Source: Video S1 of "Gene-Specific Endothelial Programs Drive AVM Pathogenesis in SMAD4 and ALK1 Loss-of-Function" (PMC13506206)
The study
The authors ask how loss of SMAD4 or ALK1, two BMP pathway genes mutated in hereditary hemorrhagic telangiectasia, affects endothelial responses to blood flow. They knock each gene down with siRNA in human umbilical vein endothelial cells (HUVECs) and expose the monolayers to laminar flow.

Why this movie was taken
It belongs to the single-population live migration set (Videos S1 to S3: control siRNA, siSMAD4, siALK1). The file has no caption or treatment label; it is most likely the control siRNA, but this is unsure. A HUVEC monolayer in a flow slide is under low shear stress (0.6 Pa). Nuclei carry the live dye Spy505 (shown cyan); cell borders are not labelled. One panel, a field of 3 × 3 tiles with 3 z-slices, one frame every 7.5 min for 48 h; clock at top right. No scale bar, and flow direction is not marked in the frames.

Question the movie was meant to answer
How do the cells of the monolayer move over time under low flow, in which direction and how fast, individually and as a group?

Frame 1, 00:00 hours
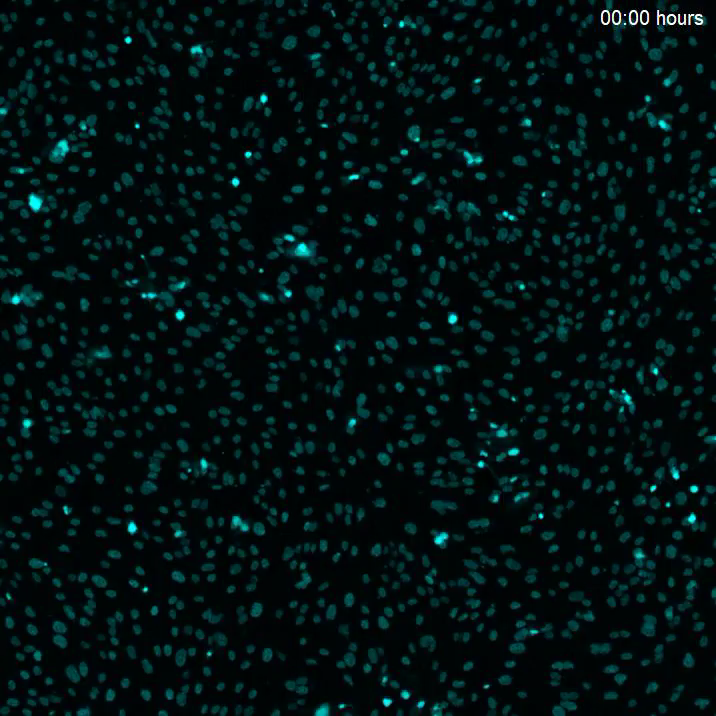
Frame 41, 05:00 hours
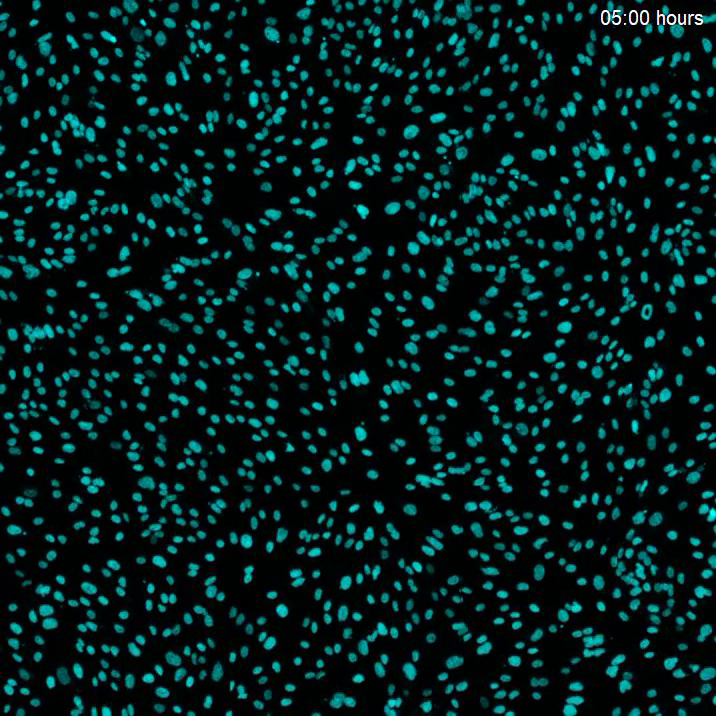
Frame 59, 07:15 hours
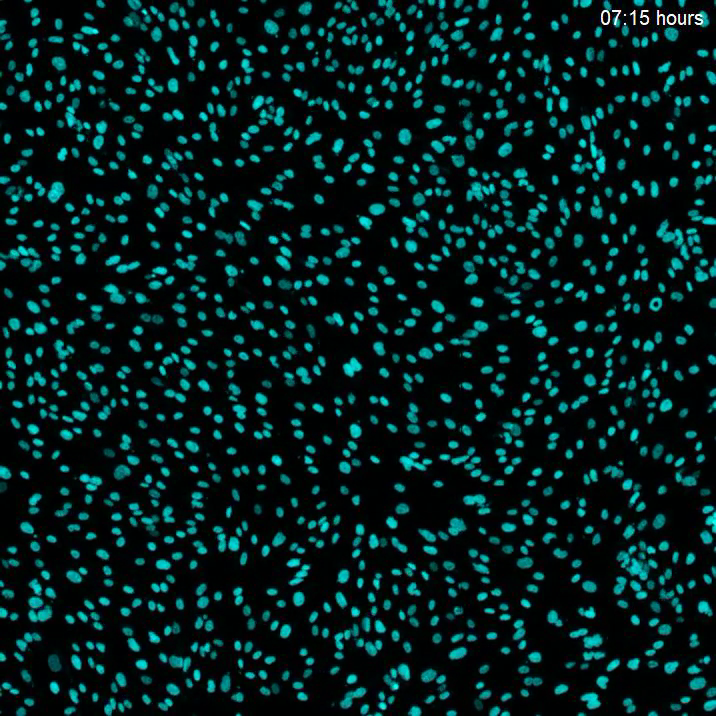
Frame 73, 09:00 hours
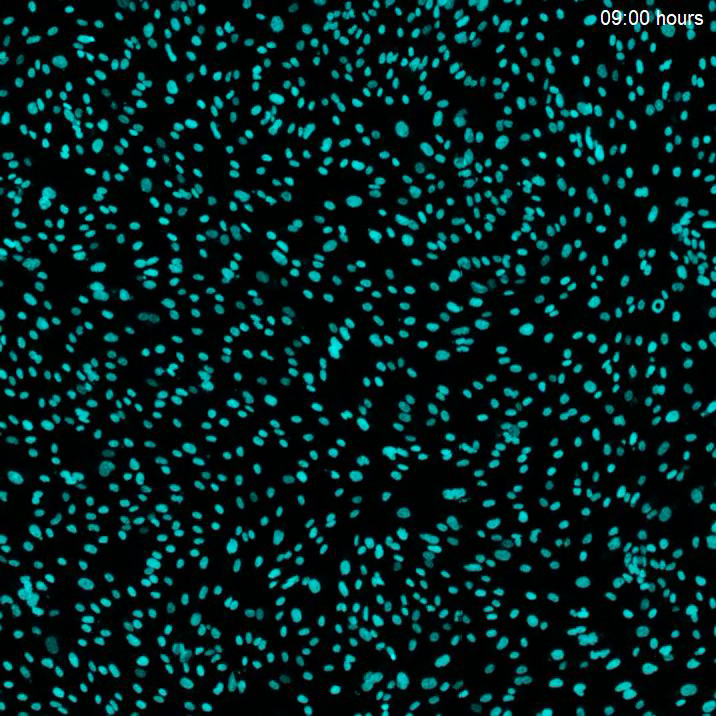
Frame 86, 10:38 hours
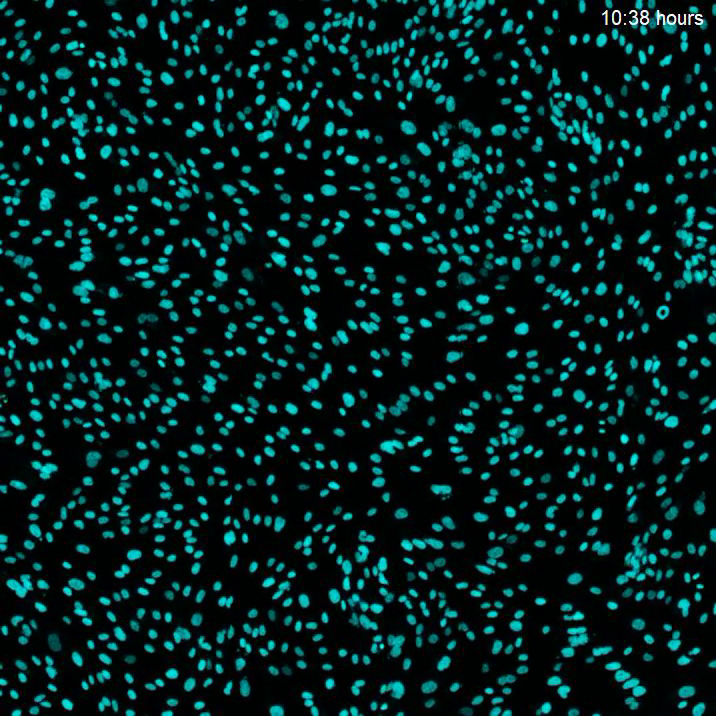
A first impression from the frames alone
Large and small nuclei read direction differently. In the notes, about two in three large nuclei go left in the first 5 h while small ones divide evenly. The later rightward drift starts in small nuclei, large ones join only around 20:38, and large ones tend left again at the end. Stage drift cannot sort nuclei by size. Nuclear size probably tracks ploidy, age or cell area, so cell state may set the sensitivity to shear or the sign of the response. A passive alternative is that large cells are displaced backward as small ones push past.

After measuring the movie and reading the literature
Large-nucleus vessel cells drift differently from small ones
In one sheet of human vessel-lining cells under gentle flow, about 64 of 101 long-followed cells with large nuclei ended up to the left while about 70% of small-nucleus cells ended up to the right; a second movie shows the same size difference more strongly and a third shows none.

No static layer, reversed flow or replicate slide is available, so what follows is a difference in motion; that it is a response to flow is inferred.

Endothelial cells under low flow may crawl against it or with it. The first reader saw large and small nuclei choosing differently, and tracking confirms it. Among nuclei followed for more than 15 h, about 64 of 101 large ones go left against 30% of small ones. In the first 5 h, 68% of 62 very large nuclei go left against 47% of 423 ordinary ones. Large ones turn right only after 12-13 h, match the small ones at about 18-20 h, and lean left again at the end. Local shuffling of size labels does not reproduce this, and size early in a track predicts velocity later.

The effect is a shift, not a rule. About 37 of 101 large nuclei go right, there is no significant difference from 16 to 30.6 h, the relation to size is not smooth, and later on area is not independently significant. Slow stage drift was not measured; it would move the absolute fractions but not the difference.

The large nuclei carry about twice the median dye signal and most stay large over 20 h. That suggests tetraploid or enlarged cells more than G2 cells; ploidy was not measured.

Among the single-population movies the difference appears in two of three. In s011 everything moves left, large nuclei nearly twice as fast. In s010 there is no overall difference, and at 22.8-30.6 h large nuclei go further right. Cell area in mosaic layers gives a rough similar trend in s013 and s014 and a weak, partly opposite one in s015. Behaviour matched to the text, plus file order, suggests s010 is control, s011 siSMAD4 and the main movie siALK1, with left upstream.

The best reading is that large cells in the main movie and s011 hold a stronger upstream bias. Counter-motion of small nuclei beside large ones was not seen, but borders are invisible. Uneven knockdown could explain the main movie, though incomplete knockdown would not explain s011. With one movie per condition, genotype dependence is untested.

The paper reports larger cells and stronger upstream migration after SMAD4 loss as separate means. Its text was not found to sort tracks by size; no figure could be opened, and the supplement holds only blots. Eight searches found no such result. The decisive test is sorting the authors' six replicates by nuclear area, with static and reversed flow.

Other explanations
1. Incomplete or uneven siRNA effect by cell size, about 15%: could explain the main movie; in s011 incomplete knockdown predicts the opposite. Untested.
2. Passive displacement of large cells by small ones, about 10%: small nuclei within 25 px of a large one v >60 px away do not differ clearly in the first 16 h (0.35 v 0.56; 0.76 v 0.85; 1.65 v 1.11 px/h). At 30.6-38 h those near large ones are more leftward (-0.18 v 0.95), i.e. shared, not counter, motion. Cell borders are unseen, so not excluded.
3. Slide-to-slide variation or a local patch effect, about 8%: local permutation argues against a patch; no replicates.
4. Speed alone, about 4%: main path speed is lower or equal for large nuclei; in s011 it is higher in every window (9.3-13.9 v 8.8-13.1), so speed may contribute there.
5. G2 phase, about 4%: 2x dye fits; long-lasting large size does not.
6. Segmentation, merging or tracking error, about 3%: filters, split-half test and galleries of 14 tracks in each of two movies show single nuclei; no full manual track check.
7. Stage drift, about 1% for the size difference. Slow drift was not measured (no fixed mark; mean y velocity is -0.93 px/h in the first 5 h), so absolute left fractions are less secure than the difference.

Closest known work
Nearest opened: PMC13506206 (source). Same: siSMAD4 cells are larger and migrate more upstream, as population means. New here: within one layer, nuclear size sorts direction cell by cell. PMC11741317, its preprint (opened, keyword passages): same means; adds that siAlk1 cells form orientation subpopulations and vary less in size; no size-sorted tracks there. PMC11632009 (opened, keyword passages): Alk1/Endoglin limit vein cell size under flow in zebrafish; size is the outcome. PMC13362034 (opened, keyword passages): multinucleated variant HUVECs have altered actin and adhesion programmes; no flow migration found. Search openings only: PMC9160721 (model of mixed with-flow and against-flow cells after Alk1 loss), PMC10503796, PMC13626832 (SMAD4 and the shear set point). Eight searches found no paper sorting endothelial flow direction by nuclear size or ploidy; closed-access work was not covered.

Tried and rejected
Merged nuclei, stage jumps, brightness, density, elongation and y bias as full explanations. Counter-motion of small nuclei beside large ones: not seen. Raised dye signal alone: small nuclei with >1.3x dye do not lean more. A universal nuclear-size effect: s010 speaks against it. 'Control' label for the main movie: probably wrong. One script failed on syntax.

